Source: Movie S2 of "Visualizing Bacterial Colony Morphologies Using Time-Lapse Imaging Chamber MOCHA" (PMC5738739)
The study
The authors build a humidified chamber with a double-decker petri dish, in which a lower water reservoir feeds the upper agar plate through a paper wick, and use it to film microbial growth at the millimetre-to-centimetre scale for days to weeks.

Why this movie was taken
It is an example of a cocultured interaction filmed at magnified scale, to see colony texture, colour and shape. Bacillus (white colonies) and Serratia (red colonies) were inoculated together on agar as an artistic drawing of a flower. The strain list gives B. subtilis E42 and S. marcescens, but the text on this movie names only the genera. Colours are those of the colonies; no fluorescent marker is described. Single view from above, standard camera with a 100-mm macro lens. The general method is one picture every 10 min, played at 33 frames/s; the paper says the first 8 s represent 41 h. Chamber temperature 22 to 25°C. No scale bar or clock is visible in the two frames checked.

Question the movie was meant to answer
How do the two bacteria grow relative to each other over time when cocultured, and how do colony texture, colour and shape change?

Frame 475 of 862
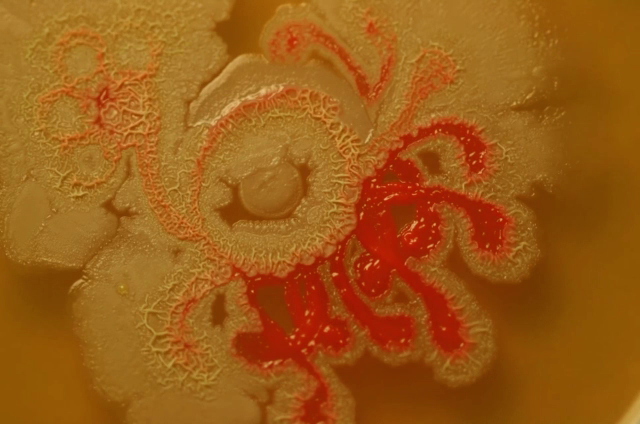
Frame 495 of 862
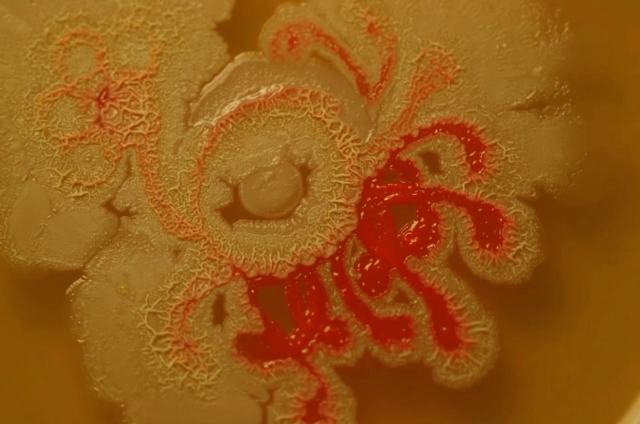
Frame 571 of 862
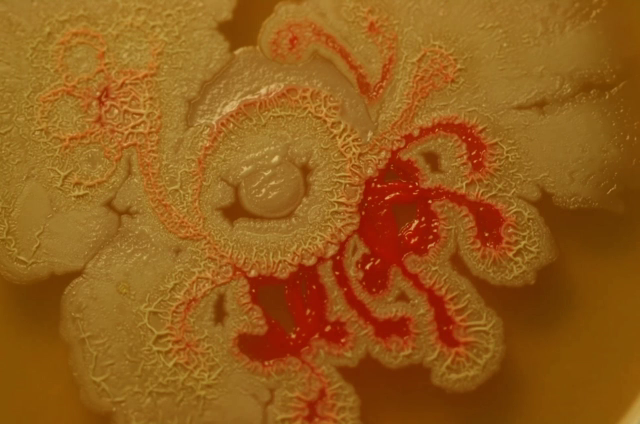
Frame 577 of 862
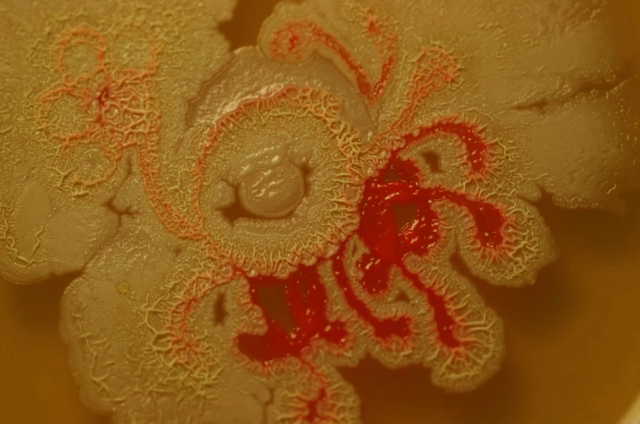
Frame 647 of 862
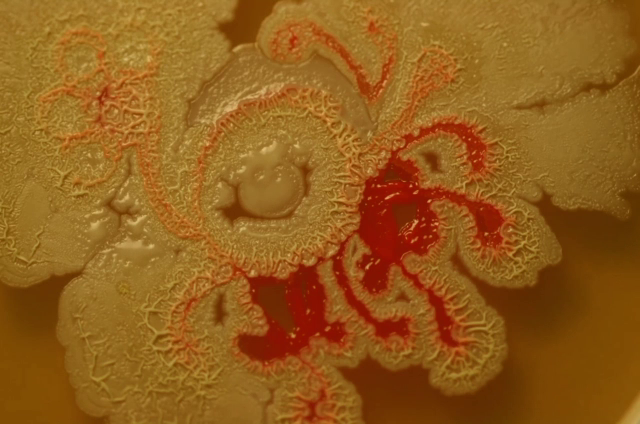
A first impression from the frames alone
Each pale notch in a Serratia core appears to continue a radial Bacillus wrinkle. Seen: the halo folds lie roughly perpendicular to the core edge, and many pale serrations look like inward continuations of single ridges. The same folds lengthen over tens of hours as the core narrows, and the encroachment continues after the outer front has nearly stopped. Inference: buckling itself may drive the invasion, because compressed matrix could push or lift pale biomass into Serratia along folds, or channels beneath folds could carry nutrients and cells. Folding is well known in Bacillus biofilms. Folds acting as invasion fingers into a neighbouring species would be more interesting. Wrinkles could instead just make pre-existing mixing visible.

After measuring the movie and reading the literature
Folds stop at red edge without driving invasion
Where Bacillus closes over red Serratia, on the three streaks measured on one plate, its surface folds pair with small notches right at the red edge, but they predict where the edge goes next weakly at best, and a streak with weak folds shrank about as much as one with strong folds.

The causal claim, that folds push Bacillus into Serratia, could not be tested directly: that needs a non-wrinkling mutant, labelled cross-sections and a second plate. The time-order test that could be run came out mostly against it.

In this film white Bacillus slowly closes over red Serratia streaks. The first reader saw pale notches in the red edge that seemed to continue radial folds of the Bacillus halo. The folds are real and roughly perpendicular to the edge on all three cores measured. Right at the edge they pair with notches: 21 of 21 tests from frame 475 on, and at frame 475, 30 of 44 notches have a crest within 1.5 px where 17 are expected. Both signals share the green channel, so part of this is built in. Farther out, 4-8 px, 8 of 21 tests hold and 19 of 44 notches match, with 16.5 expected. At 7-11 px, 10 of 21 tests hold, so some longer-range alignment exists. 'Each notch continues a fold' is too strong. Many inner crests are orange rather than pale.

Does a fold come before a notch? With the earlier notch pattern controlled, ridges predicted later notches in 11 of 72 tests, while an added effect of 0.5 px was found in 68 of 72. Four of the 12 tests at 4-8 px and the longest lag were positive, so a weak guiding effect is not excluded; notch-before-ridge was positive in 1 of 72. Overall loss does not follow fold strength: the weakly folded core lost 75% of its area, the longest core 80%, and the strongly folded third 53% (three cores). Against this, retreat speeded up in two of three cores as folds appeared. Halo texture is nearly still once the edge has passed; beside the longest core a small inward motion of 0.3 px remained after masking. By eye, Serratia rings at the upper left were covered before clear folds appeared on them, though the disc there folded during cover.

Bacillus alone folds in Movie S5. No other opened movie has Serratia with Bacillus, so nothing is claimed beyond three cores on one plate.

The source paper reports the engulfment, not the folds. The nearest paper, PMC5515258, already shows B. subtilis engulfing B. simplex with a wrinkle at the contact zone and proposes channel transport. The best reading is ordinary biofilm folding in an overgrowing sheet, with folds decorating the edge; the mechanism is inferred.

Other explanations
1. Folds drive or guide the invasion (the reader's reading), about 10%. For: local pairing, 4 of 12 positive long-lag tests, faster retreat as folds appear in 2 of 3 cores. Against: 11 of 72 forward tests positive overall, c2 shrinks as much with weak folds. A guiding effect below about 0.5 px per SD of ridge remains possible.
2. Optical only: crests reflect more light in R, G and B (about 170,77,24 against 158,61,11 in c1 at frame 475), lowering R/G and so creating notches; about 12% as the whole account, probably part of it. Against: 10 of 21 near-edge tests stay significant with the deeper threshold, and notches persist while the edge moves.
3. A shrinking Serratia core pulls the halo inward and makes the folds, about 8%. For: small inward motion beside c1 (0.28-0.29 px, masked). Against: none beside c2 and c3 (one interval each), folds without Serratia in S5, reverse tests near zero or negative.
4. Splice, compression or drift artefact: no identical consecutive frames and small drift; unlikely.

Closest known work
Nearest, PMC5515258 (opened at passages): B. subtilis rings and engulfs a B. simplex colony, covers it with matrix, chains of cells invade; a hag mutant stops at the ring. A thick wrinkle at the interface goes with motile cells, and channels in wrinkles are proposed to help carry killing factors. Left as new: Serratia as prey, and the edge-local pairing of radial folds with notches on three cores.
PMC6478825 (opened at passages): B. subtilis matrix keeps Pseudomonas out; roles reversed, no folds as fingers.
PMC9486643 (opened at passages): wrinkling and expansion of B. subtilis alone, matrix dependence.
PMC6453567 (abstract opening only): wrinkling by mechanical instability in Vibrio cholerae alone.
PMC6959979 (abstract opening only): flower patterns in mixed colonies by hitchhiking on motile cells.
No paper on Bacillus folds as fingers into Serratia appeared in these searches.

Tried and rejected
My first forward test (r -0.36 to 0.20) is biased downward by regression to the mean, since retreat contains the earlier notch; it was replaced by the partial test. My earlier statement that pairing nearly vanishes at the deeper threshold was wrong outside the 4-8 px band. Edge tracking at 6 px rejected because its window overlaps the moving edge; masked version incomplete. Correlation of R/G with ridge in the same band (about -0.9) rejected as circular. RGB crest against furrow cannot separate thin cover from glare. The printed table of a check was cut near its end. S1 rejected as a replicate: its red species is Arthrobacter.

